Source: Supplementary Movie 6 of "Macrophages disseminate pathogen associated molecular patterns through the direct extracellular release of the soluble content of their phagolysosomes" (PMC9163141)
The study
The authors film live primary mouse macrophages that have engulfed labelled particles, and test how the phagolysosomes holding those particles behave and whether autophagy proteins are involved.

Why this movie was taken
It follows an autophagy marker around engulfed beads. Cells are bone marrow-derived macrophages from LC3-GFP mice, 2 to 4 h after taking up 3.0 µm beads carrying the enzyme α-amylase. Panels: brightfield (top left); AF647SE, magenta, a stable reference dye on the beads (top right); resorufin, yellow (bottom left); LC3-GFP, green, the autophagy protein LC3 (bottom right). The medium contains resorufin maltotriose, which cannot cross membranes; it becomes fluorescent when α-amylase cuts it, so yellow reports substrate reaching the bead-bound enzyme. White arrows in three panels mark the position of one bead. The clock runs 00:00 to 00:33, probably hh:mm (as in Movie 5), so about 33 min. No scale bar is visible in the frames seen; bead size gives scale. The legend mentions a green-yellow merge, but these frames show separate panels.

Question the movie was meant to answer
Do the resorufin and LC3-GFP signals at the beads change over time, and if so, how are they related in time and place?

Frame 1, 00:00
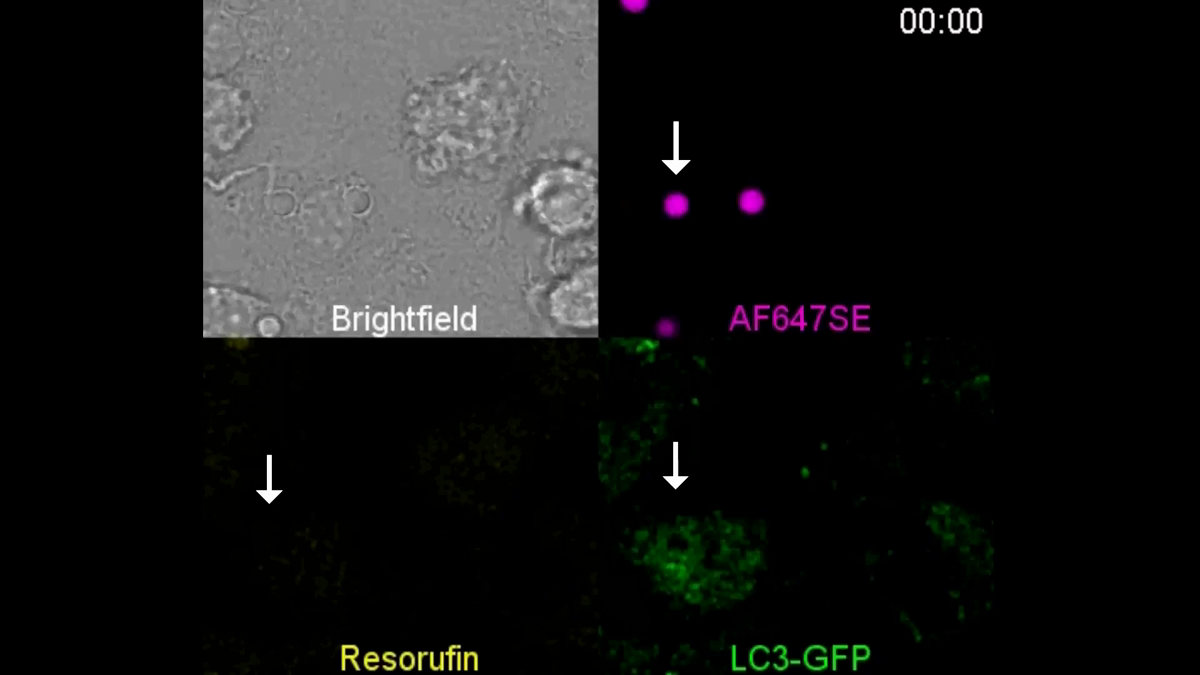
This bone marrow-derived macrophage holds swallowed beads in phagolysosomes, compartments formed when phagosomes fuse with lysosomes and generally become acidic and rich in hydrolases. LC3 normally sits free in the cytosol; once attached to lipid, it marks autophagosomes or, in other studies, single-membrane phagosomes. The experiment asks whether medium ever reaches the bead. Resorufin maltotriose cannot cross an intact membrane, so a signal would require the compartment to open to the outside, or endocytosed fluid to be delivered to it, with the bound amylase still active.

At the start, the compartment seems closed to the substrate. The AF647SE reference dye shows bright, intact labelling on the arrowed bead and its neighbour, but resorufin is near background at both. Little substrate has therefore been cut there. A sealed membrane is the simplest explanation, though low pH or proteolysis could also have weakened the enzyme. A bead cut off by the top edge of the view, outside this macrophage's LC3-bright cytoplasm, already carries faint resorufin, so bead-bound amylase can cut substrate under these conditions.

LC3-GFP is mottled through the cytoplasm, with some brighter puncta. At the arrowed bead it leaves a dark gap, consistent with the bead displacing cytosol inside the cell, and no distinct LC3 coat surrounds it. The second bead lies near the edge of the cell, also without an obvious coat. Both reporters thus start low at these two beads, so a later rise in either can be timed against the other.

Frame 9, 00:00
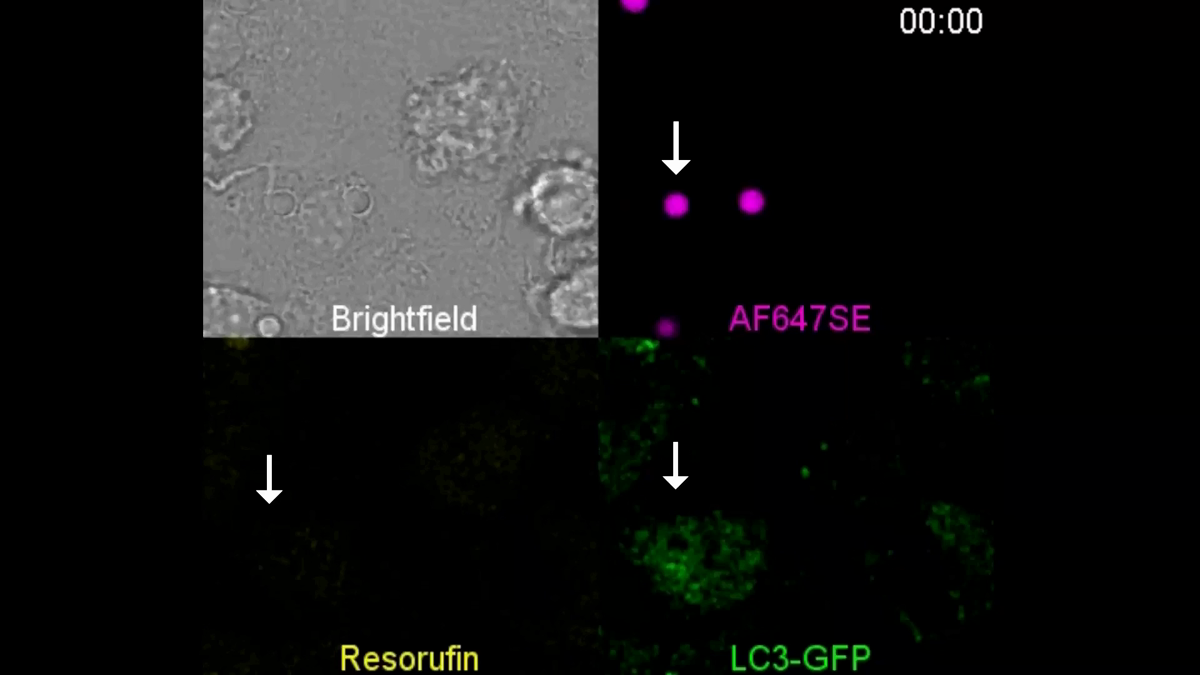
The macrophage has not visibly changed, and the clock still reads 00:00, so this is the same starting moment held on screen rather than a new time point. The arrowed bead still sits in its LC3-poor gap without a distinct coat, and resorufin remains near background at both beads. The identical LC3-GFP pattern therefore says nothing about how stable the phagolysosome is, and the lack of resorufin cannot yet be read as a membrane that stays sealed over time. Both reporters keep the same low baseline at the beads for judging which changes first.

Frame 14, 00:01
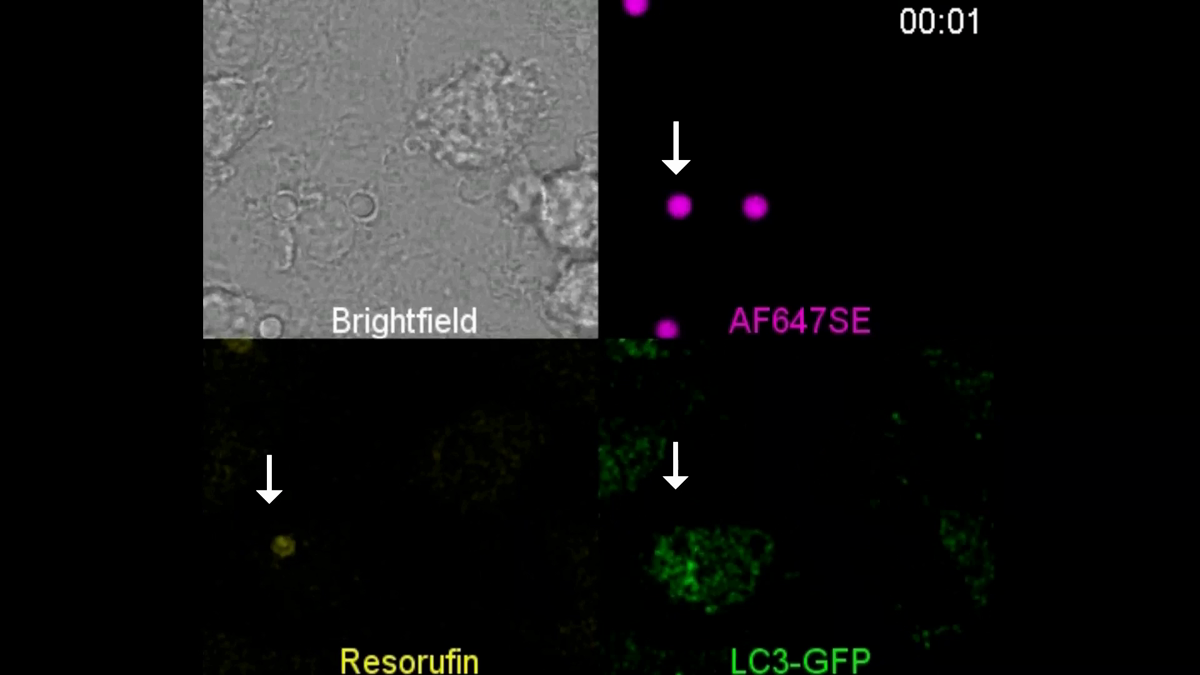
The arrowed phagolysosome has begun generating resorufin, so substrate has reached active amylase there. A dim, bead-sized signal appears within one clock minute, while AF647SE stays similarly bright, arguing against a focus change alone. The second bead in the same macrophage stays dark, so this is one compartment's behaviour rather than general substrate leakage into the cell.

The abrupt onset fits a brief opening of the phagolysosome to the medium, or fusion with a vesicle carrying fresh medium. The membrane folds now visible beside the bead could supply such fluid, but nothing links them directly. Alternatively, substrate already inside may be cut faster if a proton leak raises the pH. Product concentrated at the bead suggests retention, or production keeping pace with loss.

LC3-GFP still forms no distinct coat at this bead, and the brighter patch nearby is not clearly part of its membrane. Here resorufin has risen before any visible LC3 recruitment, although weak lipidated LC3 could be hidden in the cytosolic signal.

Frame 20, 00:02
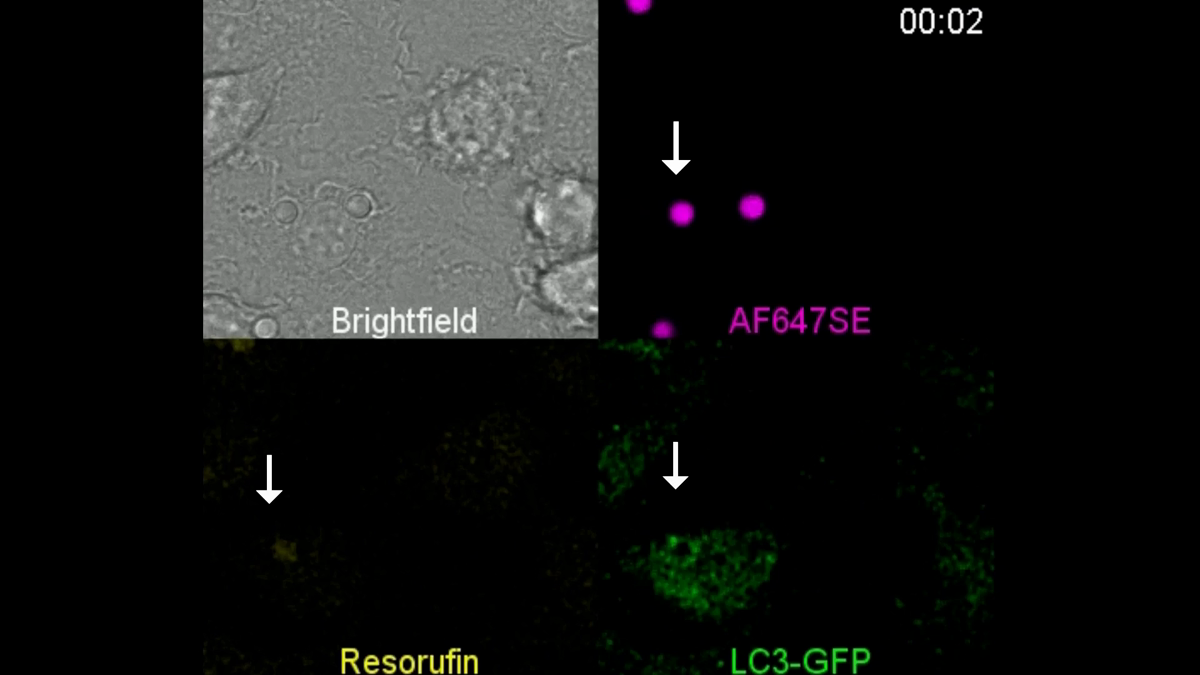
The arrowed phagolysosome is already losing its resorufin. The signal is dimmer and less bead-shaped than a minute ago, while AF647SE stays bright, so the bead has not simply left focus. This weakens the idea of lasting product retention and suggests a brief pulse of substrate cutting, with loss now outpacing production. Resorufin may be escaping through an opening or, in its protonated form, across the membrane. Alternatively, the compartment may have resealed and re-acidified, which would dim resorufin and slow the amylase. Very faint speckle around the bead could be escaped product, but it is too close to background to tell.

The macrophage is remodelling its surface: the folds beside the arrowed bead have gone, and new ones curve around the second bead, which still makes no detectable resorufin. LC3-GFP now outlines a clearer gap at the arrowed bead, with brighter spots at its edge. These could be early LC3 recruitment, but displaced cytosol would look similar, and there is still no continuous coat.

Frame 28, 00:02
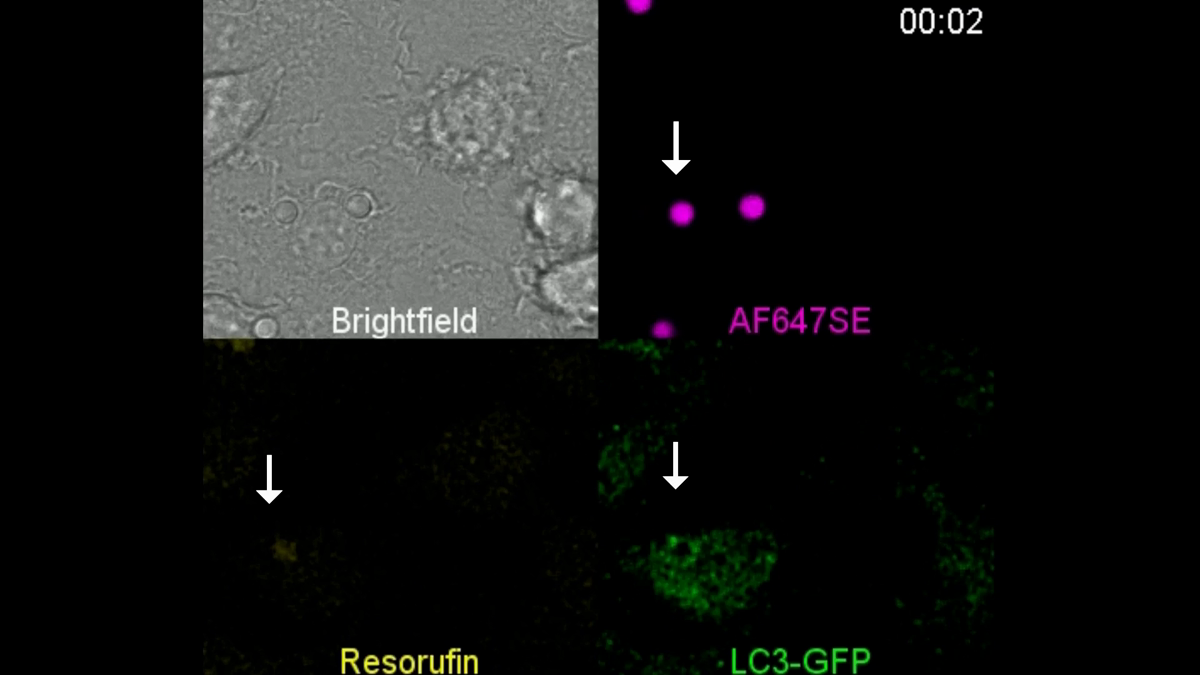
The macrophage has not visibly changed. The clock still reads 00:02 and every panel matches, so this is the same time point held on screen and not a second measurement. The weakened resorufin at the arrowed phagolysosome therefore cannot be read as a plateau, with substrate cutting balanced against product loss. Nor does the unchanged LC3-GFP pattern show that the bright spots beside the bead are stable, as lasting recruitment to its membrane would require.

The earlier reading of resorufin loss still rests on a single step between 00:01 and 00:02, in which the signal fell by about half but stayed clearly above background. A brief pulse remains the likelier reading because AF647SE held steady, but only later time points can show whether the compartment goes dark, as resealing and re-acidification might predict, or lights up again through renewed access of substrate to the amylase.

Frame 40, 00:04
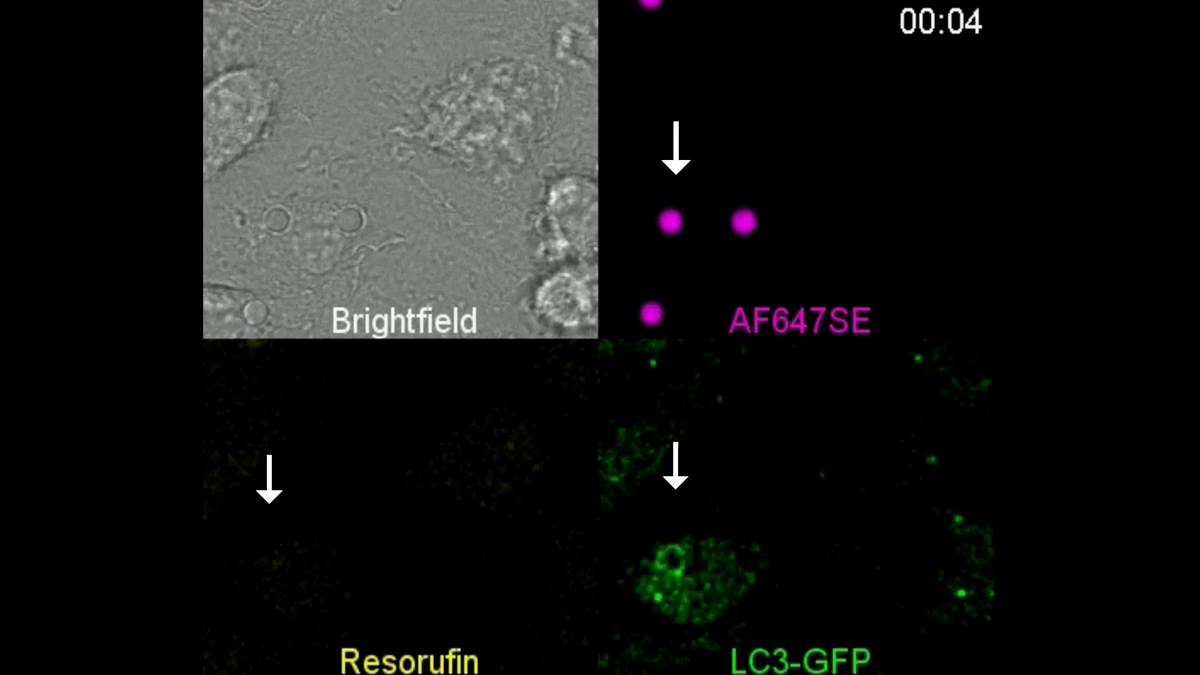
The macrophage is now putting LC3 onto the arrowed phagolysosome. By 00:03 LC3-GFP already forms a nearly complete ring, about three times as bright as the surrounding cytosol, and at 00:04 the ring persists, centred on the AF647SE signal. Displaced cytosol alone no longer explains this, so the bright spots at 00:02 were probably early recruitment. The second bead, which made no detectable resorufin, has no comparable ring, so the response is local to this compartment.

Resorufin had already fallen to background by 00:03, with only a faint trace at 00:04, so the order here is a brief pulse and then an LC3 coat within two minutes of its onset. Lost ion balance or membrane damage could be the trigger: in other systems, such stress makes the V-ATPase recruit ATG16L1, which attaches LC3 directly to single membranes (PMC9082624; PMC10561555), and chemically damaged lysosomes gain LC3 in under 12 min (PMC10561555). That would suit this speed, but an enclosing autophagosomal membrane could look the same. The dark bead fits resealing and re-acidification, though an open compartment leaking its product would also be dark.

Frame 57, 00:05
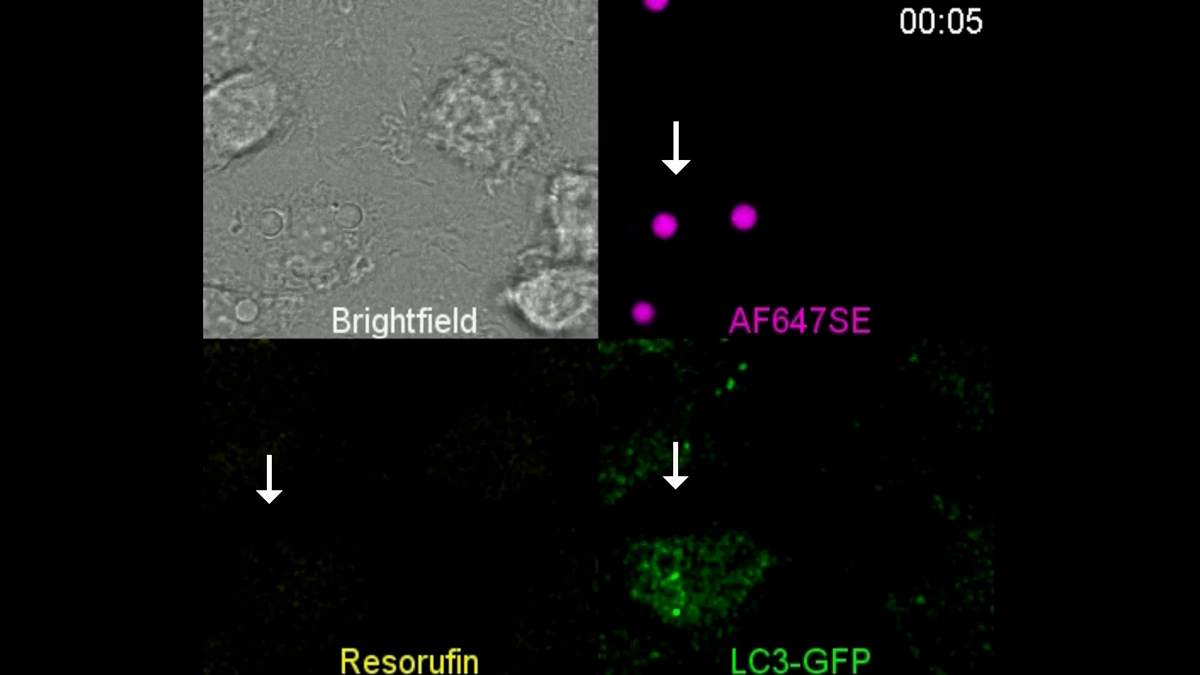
The LC3 coat on the arrowed phagolysosome is already weakening and becoming patchy. The near-continuous ring of 00:04 is now a dimmer, uneven rim, about three-quarters as bright but still above the surrounding cytosol, with the strongest LC3-GFP in spots on the side facing the cell interior. AF647SE stays bright, so the bead is still in view, though a slight focus shift could thin the rim.

If the loss is real, ATG4 may be cutting LC3 from its lipid, or coated membrane may be leaving as tubules or vesicles; damaged lysosomes form LC3-positive tubules in other work (PMC10561555). The inward spots could be such membrane or separate autophagosomes; one time point cannot tell.

Resorufin remains at background, so LC3 changes without detectable new substrate cutting. This could mean resealing, but does not prove it. The second bead still has no clear ring. The two beads have moved slightly apart as the macrophage's cytoplasm extends, showing that the cell remains motile.

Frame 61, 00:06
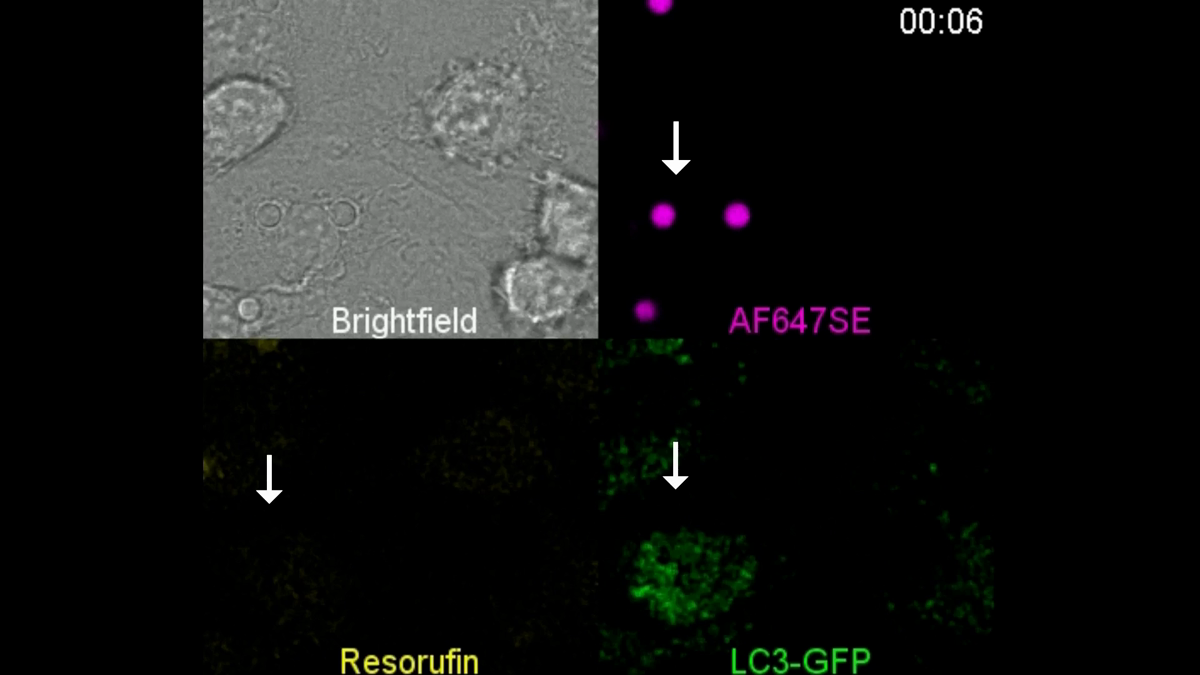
The arrowed phagolysosome has now lost its distinct LC3 coat. It lies in a dark gap, its rim back to about the level seen before the pulse, with LC3-GFP concentrated in coarse clumps beside it and along its outer flank. These could be partial coat, shed membrane or nearby autophagosomes. Because they are no longer only on the inward side, as at 00:05, the spots there were probably not a stable patch on this membrane. The macrophage's LC3-bearing cytoplasm has also become more compact and the beads have drawn closer, so crowding or a focus change may add to the brightness. Resorufin stays at background at both beads in this cell.

Elsewhere, resorufin has appeared at the left edge of the view, over a barely visible AF647SE signal, so substrate may be reaching a phagolysosome there. The top-edge bead has carried faint resorufin since the start; it dipped at 00:05 and has recovered now. Other compartments thus seem to follow their own schedules. LC3-GFP lies over the top-edge bead throughout, without a clear hollow ring, so no order can be read there.

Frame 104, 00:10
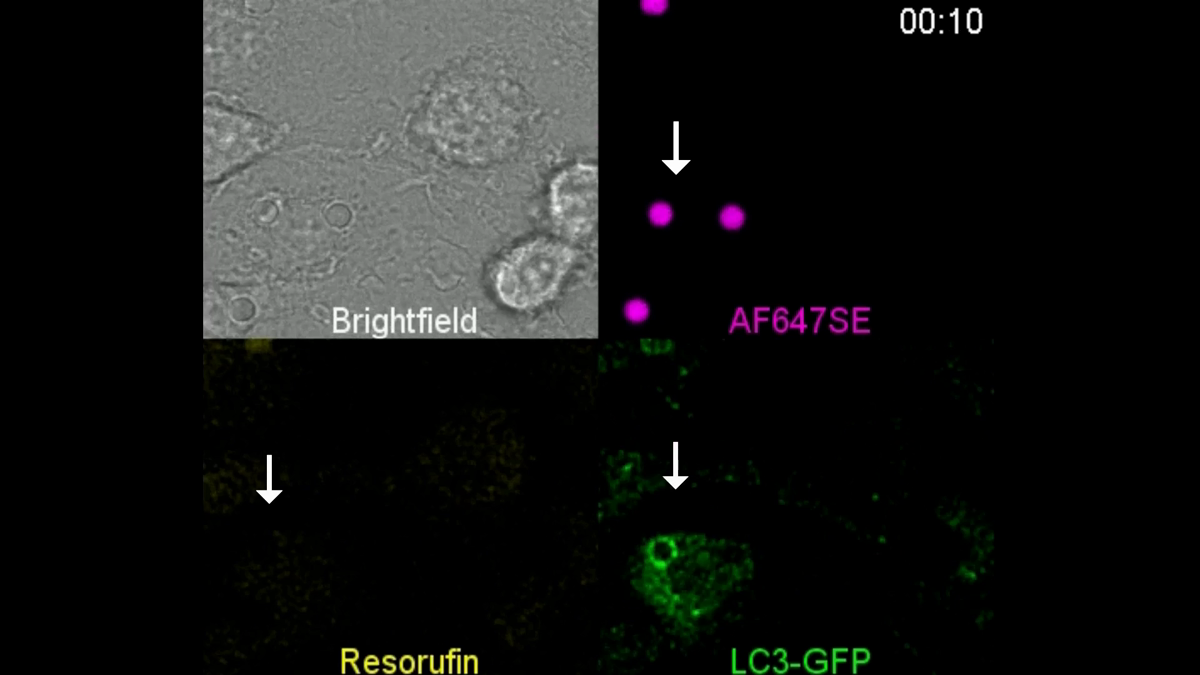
The arrowed phagolysosome has gone through a second, longer round of the same response. Resorufin reappears at 00:07, about as bright as in the first pulse, dims somewhat but persists through 00:08 and 00:09, and is back at background by 00:10. LC3-GFP shows at most a faint rim at 00:07, begins to form a ring by 00:08, is strong by 00:09 while product is still present, and is brightest and most complete at 00:10, after resorufin has gone.

The amylase therefore remained active through the dark period, which weakens a permanently open, leaking compartment as its explanation. Repeated access to substrate, or repeated pH rises, fits better, and the first LC3 coat did not prevent recurrence. Return of the coat within one to two minutes favours direct LC3 lipidation on the stressed membrane over slow autophagosome building, without proving it. Coating may accompany repair and re-acidification, but the order alone cannot show that LC3 causes either.

The second bead stays dark and uncoated, so the trigger remains local. The top-edge bead keeps its resorufin throughout, so pulse lengths differ between compartments.

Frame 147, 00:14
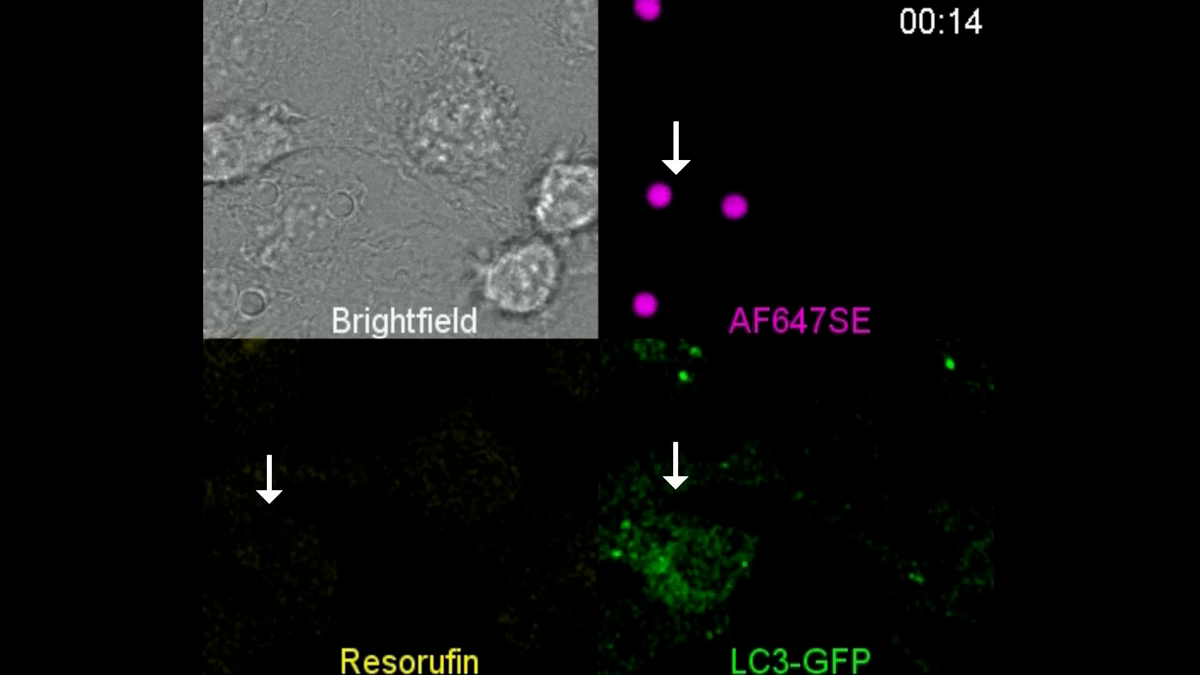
The arrowed phagolysosome has lost its second LC3 coat. The ring, strongest at 00:10, is faint and broken at 00:11 and no longer distinct from 00:12 to 00:14. AF647SE stays bright, but the bead looks different in brightfield, so a small focus change may contribute. Loss after both rounds makes a real, short-lived coat more convincing. ATG4 may be freeing LC3, or coated membrane may be leaving. The LC3-GFP clump now on the bead's inner side could be such membrane or separate autophagosomes.

Resorufin stays at background there, so the coat disappears without new detectable substrate cutting. This suits a response that ends as the compartment recovers, though recovery itself is not measured.

The second bead remains dark and uncoated. At the top-edge bead, resorufin has weakened to about half by 00:14 but is still above background, so its longer episode has not ended. Bright LC3 puncta have appeared nearby, but they sit off the bead and form no clear ring, so they may be ordinary autophagosomes.

